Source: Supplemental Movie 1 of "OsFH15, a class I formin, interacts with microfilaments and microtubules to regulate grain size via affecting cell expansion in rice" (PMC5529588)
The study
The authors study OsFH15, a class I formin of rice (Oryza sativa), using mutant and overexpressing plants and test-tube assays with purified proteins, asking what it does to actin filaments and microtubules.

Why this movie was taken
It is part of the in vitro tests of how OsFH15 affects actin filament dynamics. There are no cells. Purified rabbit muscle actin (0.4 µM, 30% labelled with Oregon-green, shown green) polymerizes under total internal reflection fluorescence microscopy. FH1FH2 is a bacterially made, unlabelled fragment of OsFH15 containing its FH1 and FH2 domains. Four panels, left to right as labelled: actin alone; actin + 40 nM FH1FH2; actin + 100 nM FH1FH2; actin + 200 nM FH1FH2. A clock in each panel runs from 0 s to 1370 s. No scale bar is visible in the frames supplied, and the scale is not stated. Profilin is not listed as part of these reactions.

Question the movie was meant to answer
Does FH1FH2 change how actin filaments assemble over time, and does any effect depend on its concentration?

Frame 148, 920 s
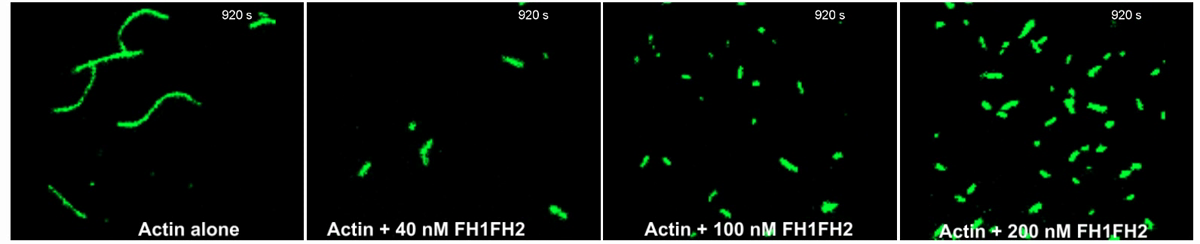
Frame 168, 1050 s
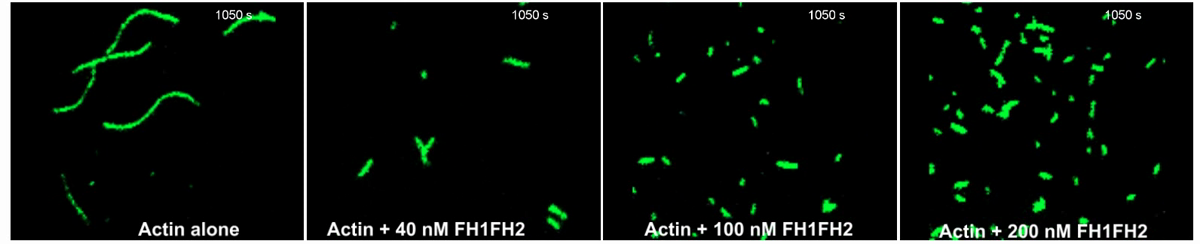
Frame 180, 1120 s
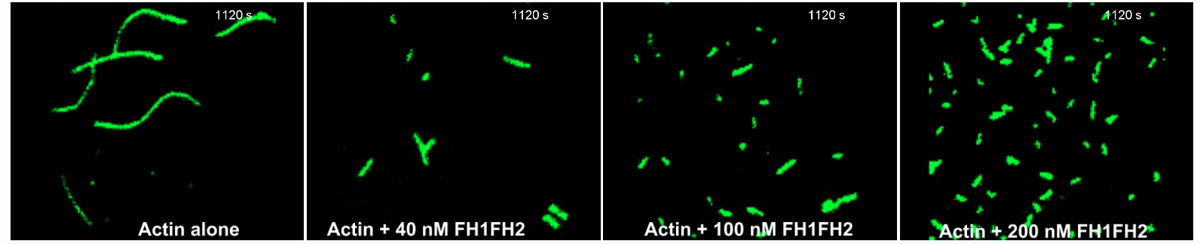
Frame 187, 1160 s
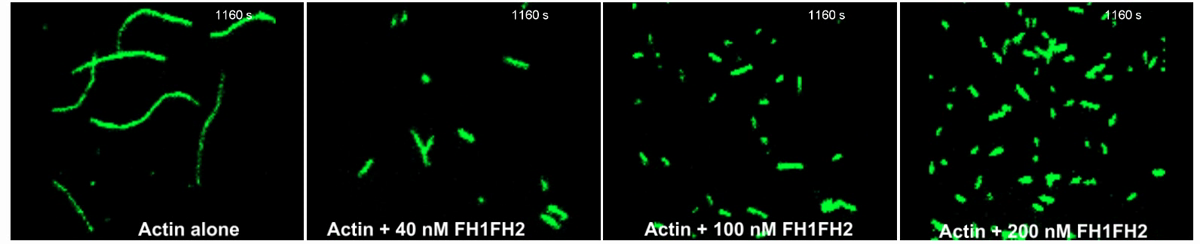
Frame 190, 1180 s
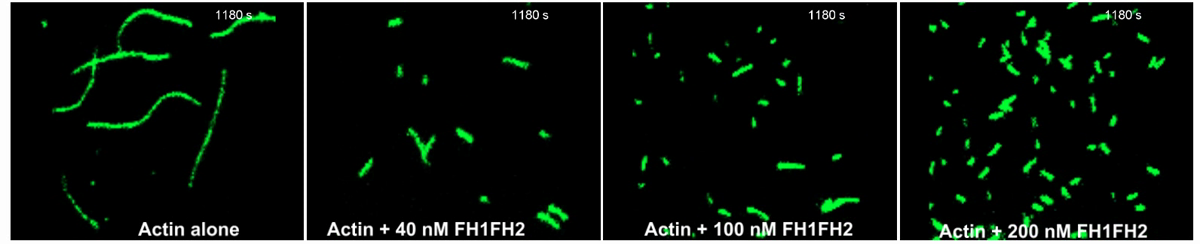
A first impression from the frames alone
Individual filament ends pause, then restart near the control speed. Seen: one rod is almost static until about 850 s and then lengthens. One Y arm grows to about 1170 s, pauses to about 1290 s and resumes. The rod above the Y begins only after about 1230 s. Neighbours in the same solution stay constant, so monomer depletion cannot explain the differences. Established: FH2 dimers bind barbed ends and can slow or cap them, and formins can dissociate. Inference: FH1FH2 switches ends between blocked and free with dwell times of minutes, rather than slowing every end uniformly. Pauses in surface-held filaments can also come from the glass.

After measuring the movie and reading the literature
Formin-treated actin filaments grow in stops and starts
With a low dose of a rice formin fragment, 8 of 9 tracked actin filament ends in one field stood nearly still for over a minute and 6 of those 9 later grew at up to near-normal speed, a pattern that averaging hides; what makes them stop was not tested.

Actin filaments normally lengthen steadily at one end. The paper says the FH1FH2 fragment of OsFH15 slows this with dose and plots one mean rate per dose. The first reader proposed that ends at 40 nM instead switch between blocked and free. The pauses are there; the switching is not proven. Bound protein cannot be seen, polarity is unknown, and only one field exists at this dose.

After removing duplicate frames and rebuilding the clock, I traced tips. Control kymographs are nearly straight, 2.8-4.2 subunits/s while growing, close to the paper's 3.6. Tips at 40 nM form staircases: 8 of 9 ends pause for at least 80 s, and 6 of 9 then grow fast, against 1 of 6 control ends pausing, or 2 of 7 if a hidden tip is scored worst case. Arrest fills 62% of end-time (48-67% across cut-offs), against 3%, or up to 18% in the worst case. Simulated uniform slow growth gives 6%. Four more control ends in movie 2 show no true pause. Brightness is constant.

In the adjacent pair one rod extends at about 3 subunits/s while its neighbour stands still, so shared monomer depletion is not the cause. The simplest account is a formin that nearly blocks the end while bound and later leaves; the slow phases match the paper's 200 nM mean of about 0.4. That is inference.

Several results go against the stronger reading. A complete run-stop-run appears in only 2 of 9 ends, no commoner than in the control (1 of 6), so a single release of the nucleating formin explains most ends. Control filaments stall too: one at a crossing, one at a spot on the glass, one with no clear cause. Pauses in formin-free actin are in print. Resumptions partly cluster at 1180-1300 s. At 100 nM rods show bursts between slow phases, but the pause fraction depends on cut-off (33-79%). Movie 2's 200 nM panel is the same recording.

The paper reports capping, and the parts I read show no pauses. Its 40 nM mean, 2.7, resembles growing-phase speeds, whereas the net rate here is 0.92; this field may be atypical. The nearest work is formin dissociation in flow with mDia1 and mDia2. What remains is a new case of a known kind, for a plant formin fragment alone, needing labelled FH1FH2 on seeded filaments.

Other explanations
1. Obstruction by glass, neighbours or crossings (~25%). For: actin alone stalls too. C2 reaches a crossing filament at ~720 s and is not seen beyond it until ~1050-1110 s (could be hidden rather than stopped); C6 sits at a fixed spot at 0.8 sub/s 1170-1290 s then runs at 4.2; C5 pauses 1000-1100 s. Methylcellulose, no tether described. Against: pauses 48-67% v at most 13-18% of time, mostly without a visible obstacle. FH1FH2 adsorbed on glass could hold ends; not separable here.
2. Small bundles with a second filament emerging (~15%). FH1FH2 bundles actin (paper text; movie 3); saturated display hides filament number. Against: steady ramps.
3. Uniform slow growth plus noise (<3%): simulation gives 6% pausing.
4. Global focus, display or monomer change (~5%): brightness flat and ends do opposite things, but several resumptions cluster in time.
5. Watching a pointed end: may explain the never-growing upper pair end only.

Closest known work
Nearest: PMC5969902 (opened, passages): mDia1/mDia2 leave barbed ends of single filaments in flow and growth rate changes on release. Same: formin residence sets filament speed. Differs: animal formins, attachment controlled, and with profilin release makes growth slower, not faster.
PMC4375888 (opened, passages): barbed ends in TIRF show occasional pauses, earlier ones called artefacts; same pause phenotype without formin.
PMC11773026 (opened, passages): Bni1p dissociation during elongation; some formins leave shortly after nucleation.
PMC8706662 (opened, passages): rice OsFH3 inhibits elongation without profilin.
PMC4660045, PMC4660058 (abstracts in search only): mDia1 with capping protein; the first reports a reversible long-lived complex.
Left as new: minute-scale pauses and near-control runs of single ends with a plant formin fragment alone, not seen in the papers opened.

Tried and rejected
Repeated frames (removed by clock). Brightness drift (flat). Monomer depletion (neighbours differ). Uniform slow growth (simulation). Movie 2 200 nM panel as replicate (same recording). Movie 2 M2d and the +OsPRF1 pauses (paths end at the field edge or in a tangle; the 46% profilin figure is not used). A sliding-window detector missed the left Y-arm pause, so piecewise fits were used. Control windows start where tips are visible, which could understate control pausing; rerun with C2 as worst case and three cut-offs. Repeated switching as a difference from control: not supported by counts. 100 nM fraction (33-79%) is too cut-off dependent to use as a dose test. 200 nM rods were not traced.

